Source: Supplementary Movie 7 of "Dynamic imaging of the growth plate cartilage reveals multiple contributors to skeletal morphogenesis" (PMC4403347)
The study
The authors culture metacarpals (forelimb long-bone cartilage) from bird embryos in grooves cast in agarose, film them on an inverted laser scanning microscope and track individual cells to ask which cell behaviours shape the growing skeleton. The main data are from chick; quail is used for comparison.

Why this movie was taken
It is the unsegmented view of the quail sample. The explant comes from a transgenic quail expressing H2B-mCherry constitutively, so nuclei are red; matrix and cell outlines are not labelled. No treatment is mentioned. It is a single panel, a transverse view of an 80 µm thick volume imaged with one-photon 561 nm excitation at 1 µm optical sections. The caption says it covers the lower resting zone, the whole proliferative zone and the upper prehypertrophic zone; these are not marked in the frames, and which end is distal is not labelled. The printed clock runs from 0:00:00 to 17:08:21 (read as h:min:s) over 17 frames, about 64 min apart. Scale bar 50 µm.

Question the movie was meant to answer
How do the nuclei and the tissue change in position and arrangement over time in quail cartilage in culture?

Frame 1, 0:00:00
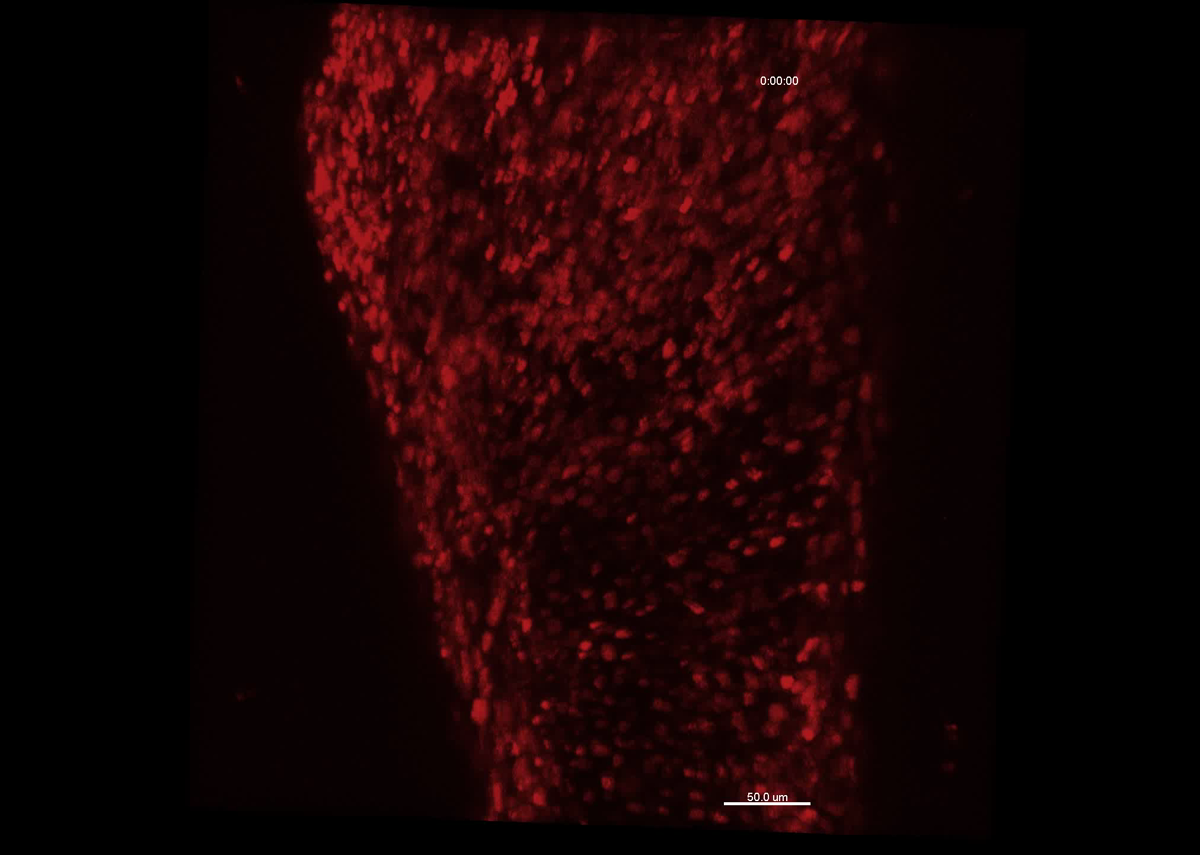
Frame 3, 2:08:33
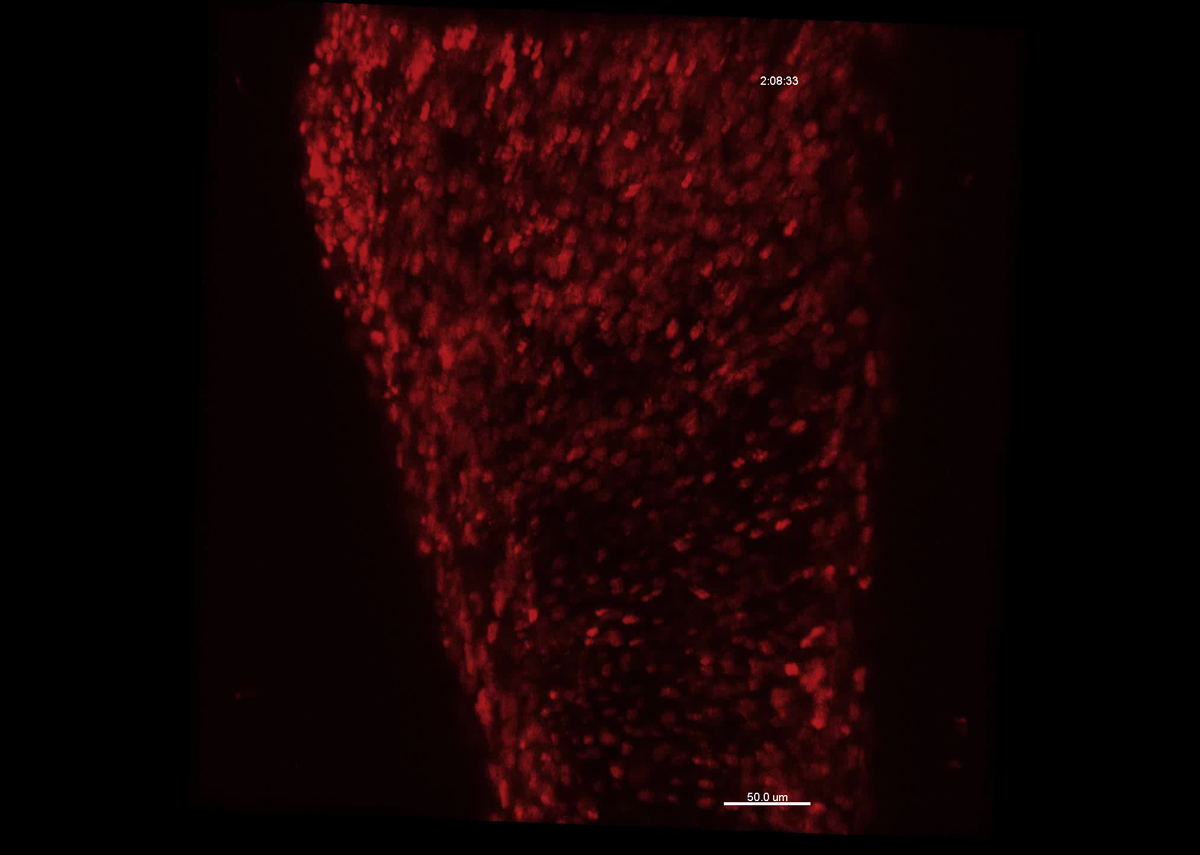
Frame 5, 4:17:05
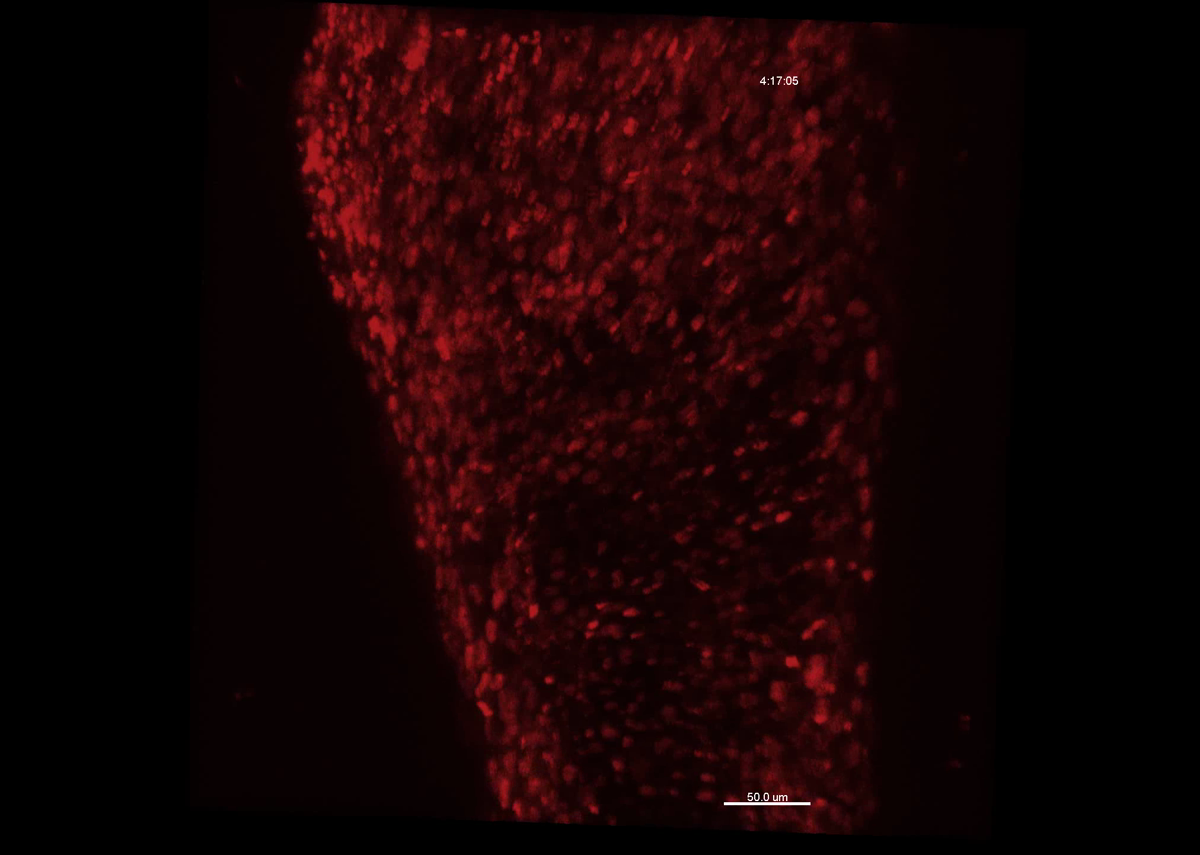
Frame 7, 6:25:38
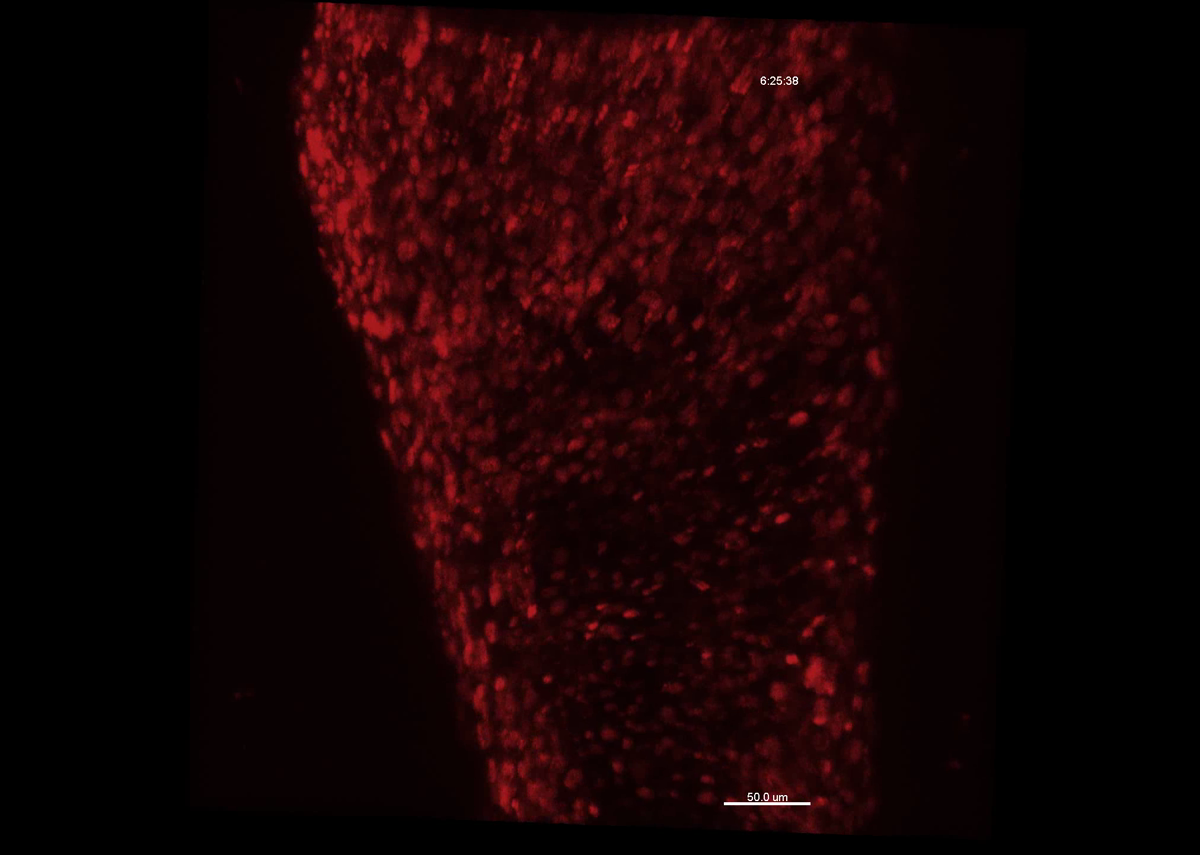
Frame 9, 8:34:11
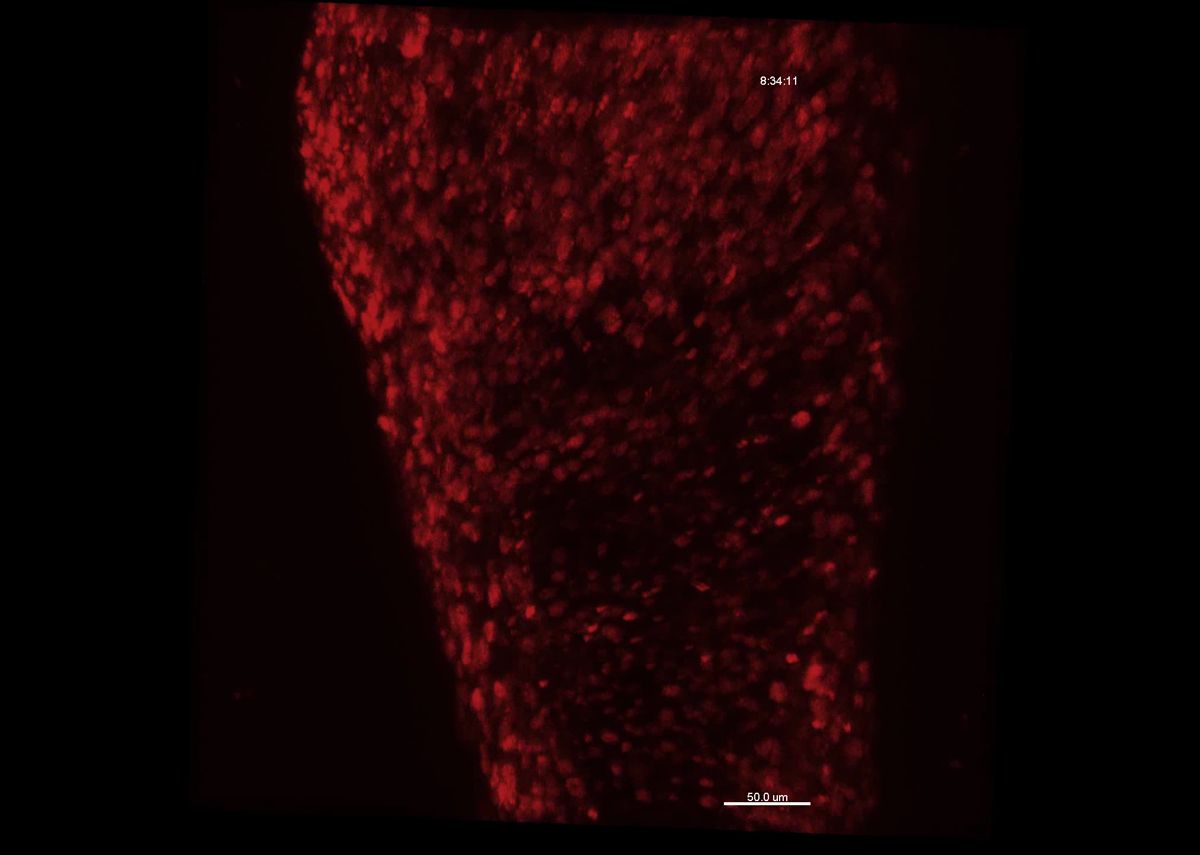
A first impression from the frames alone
The flank surface remodels from a ragged fringe of small bright bodies into a smooth sheet of larger, lengthwise nuclei. In the first four frames the sloping edge carries many small, bright, often isolated bodies, some only a few micrometres across and standing slightly outside the main layer. By about 9 to 12 h most are gone, the outline is smooth, and the layer consists of larger oval nuclei lying along the bone axis. The notes report clusters reshuffling, but not this one-way change. It may be healing of a dissected perichondrium: dead or loose cells are shed or engulfed and survivors spread into a continuous sheath. A re-formed sheath could alter mechanical restraint during the same hours as the growth lull and its recovery, which is speculative.

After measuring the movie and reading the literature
Ragged surface of cultured bone rudiment smooths out
In one quail wing-bone cartilage, one ragged side became smoother and lost most of its smallest bright bodies between about five and ten hours in culture, perhaps because a surface disturbed by dissection was tidying itself, though the cause was not tested.

The claim was that the sloping surface of a cultured quail metacarpal turns one-way from a ragged fringe of small bright bodies into a smooth sheet of larger, lengthwise nuclei. The deciding tests, nuclear shape in the 3D stack and a death or membrane label, cannot be run on this projection. What follows is one explant.

The outline does smooth. Roughness is 2.4-3.4 µm in frames 1-6, peaks at frame 6 (5.4 h), and is about 2 µm from frame 10; fixed thresholds agree. In a window that follows the sliding tissue, the smallest outer objects fall from 25 of 125 views (frames 1-5) to 5 of 102 (frames 8-12), then partly return, 12 of 116. Median outer area rises from 22-31 to 39-47 µm². Loss of focus is unlikely: texture lengthens along the bone only, and interior regions do not show the rise.

Several measurements go against the stronger reading. Lengthwise alignment does not clearly rise when tissue is followed (P 0.23). Deeper objects also enlarge later. Small objects are re-found less often than large ones at both depths and in every period, so no special early surface population is shown (all). Puncta remain late. Tissue slides 25-34 µm along the flank by frame 12, and the paper's tracks show depth motion of about 12 µm distally, so tilt may contribute. Compaction and brightening may merge neighbouring nuclei.

Of six flank sites followed by hand, two show fragment-like puncta that vanish, one isolated body persists and joins the layer, and three show neither. In the one testable chick movie, one of two loose bodies breaks up and fades over about 25 h while the other stays. That ragged flank smooths from 4.75 to about 2.1 µm in 21 h; the cleaner side falls slightly, 1.13 to 0.7-0.9. Rising GFP confounds this.

Surface clean-up and settling after dissection is the best reading, at about even odds. Death, shedding, engulfment, spreading and dissection as cause are inferred. The surface is nucleated from the start, so no lost sheath re-forms. The link to the growth lull rests on one coincidence: quail velocity is lowest near 8 h, but chick near 5 h while its surface smooths for about 40 h.

The paper does not report it in the text passages and figures examined. The nearest opened work describes perichondrium-like layers forming on cultured cartilage over weeks. The result is mainly a caution about surface state in fresh explants.

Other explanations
1) Tilt, roll or sliding brings another surface into the imaged slab (about 25%, probably a contributor). For: 25-34 µm of sliding along the flank by frame 12; the paper's own Supp Fig 5c,d shows depth displacement to about -12 µm distally; deeper objects also enlarge late. Against: the change survives in a tissue-following window; x motion at the head is graded widening (-10/-11 px left, +9 px right, frames 1-7), not a uniform shift. A projection cannot exclude it. 2) Overlapping nuclei merge as the layer compacts and brightens (band 76 -> 95), about 15% as the main cause and likely a partial cause of the area rise. For: outer views per frame fall, 125 in 5 frames to 102 in 5. Against: axial-only change in texture. 3) Dead material bleaches and cannot renew its H2B-mCherry, so bodies become invisible rather than leave (about 10%). For: a static speck fades from 56 to 13 grey levels. Against: a second fades only from 33 to 23; fading does not smooth or enlarge neighbours. 4) Focus or codec change, nearly excluded: interior controls flat, one axis only.

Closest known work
Nearest opened: PMC6237212 (keyword passages). Rat chondrocyte pellets form a perichondrium-like layer over 21 days; it cites Kavumpurath & Hall 1989 on in vitro re-formation of the perichondrium from perichondrium-free embryonic chick Meckel's cartilage (not opened, seen only as a citation). Same: a surface layer becoming ordered on cultured cartilage. Differs: days to weeks, sheath fully absent at the start, fixed material. Also opened by keyword: PMC6037772, live mouse ulna explants dissected so as not to damage the perichondrium, with no surface remodelling in the passages found; PMC5226350, metatarsal culture, perichondrium only as development in the passage returned. Left as new: only the hour-scale live description of a smoothing flank in one quail explant and one chick explant.

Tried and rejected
Focus change (interior controls). Fixed-threshold brightness effect on roughness (same with local threshold). Sliding as sole cause (tissue-following window). Rise in lengthwise alignment: not confirmed once tissue is followed. Preferential early loss of small bodies at the surface: not specific, since small objects are re-found less often at both depths and in all periods (linking beats chance, 69 vs 21 of 101 for large and 21 vs 9 of 60 for small). Right quail flank as a control: too dim, no objects. First crops missed the flank and were redone.

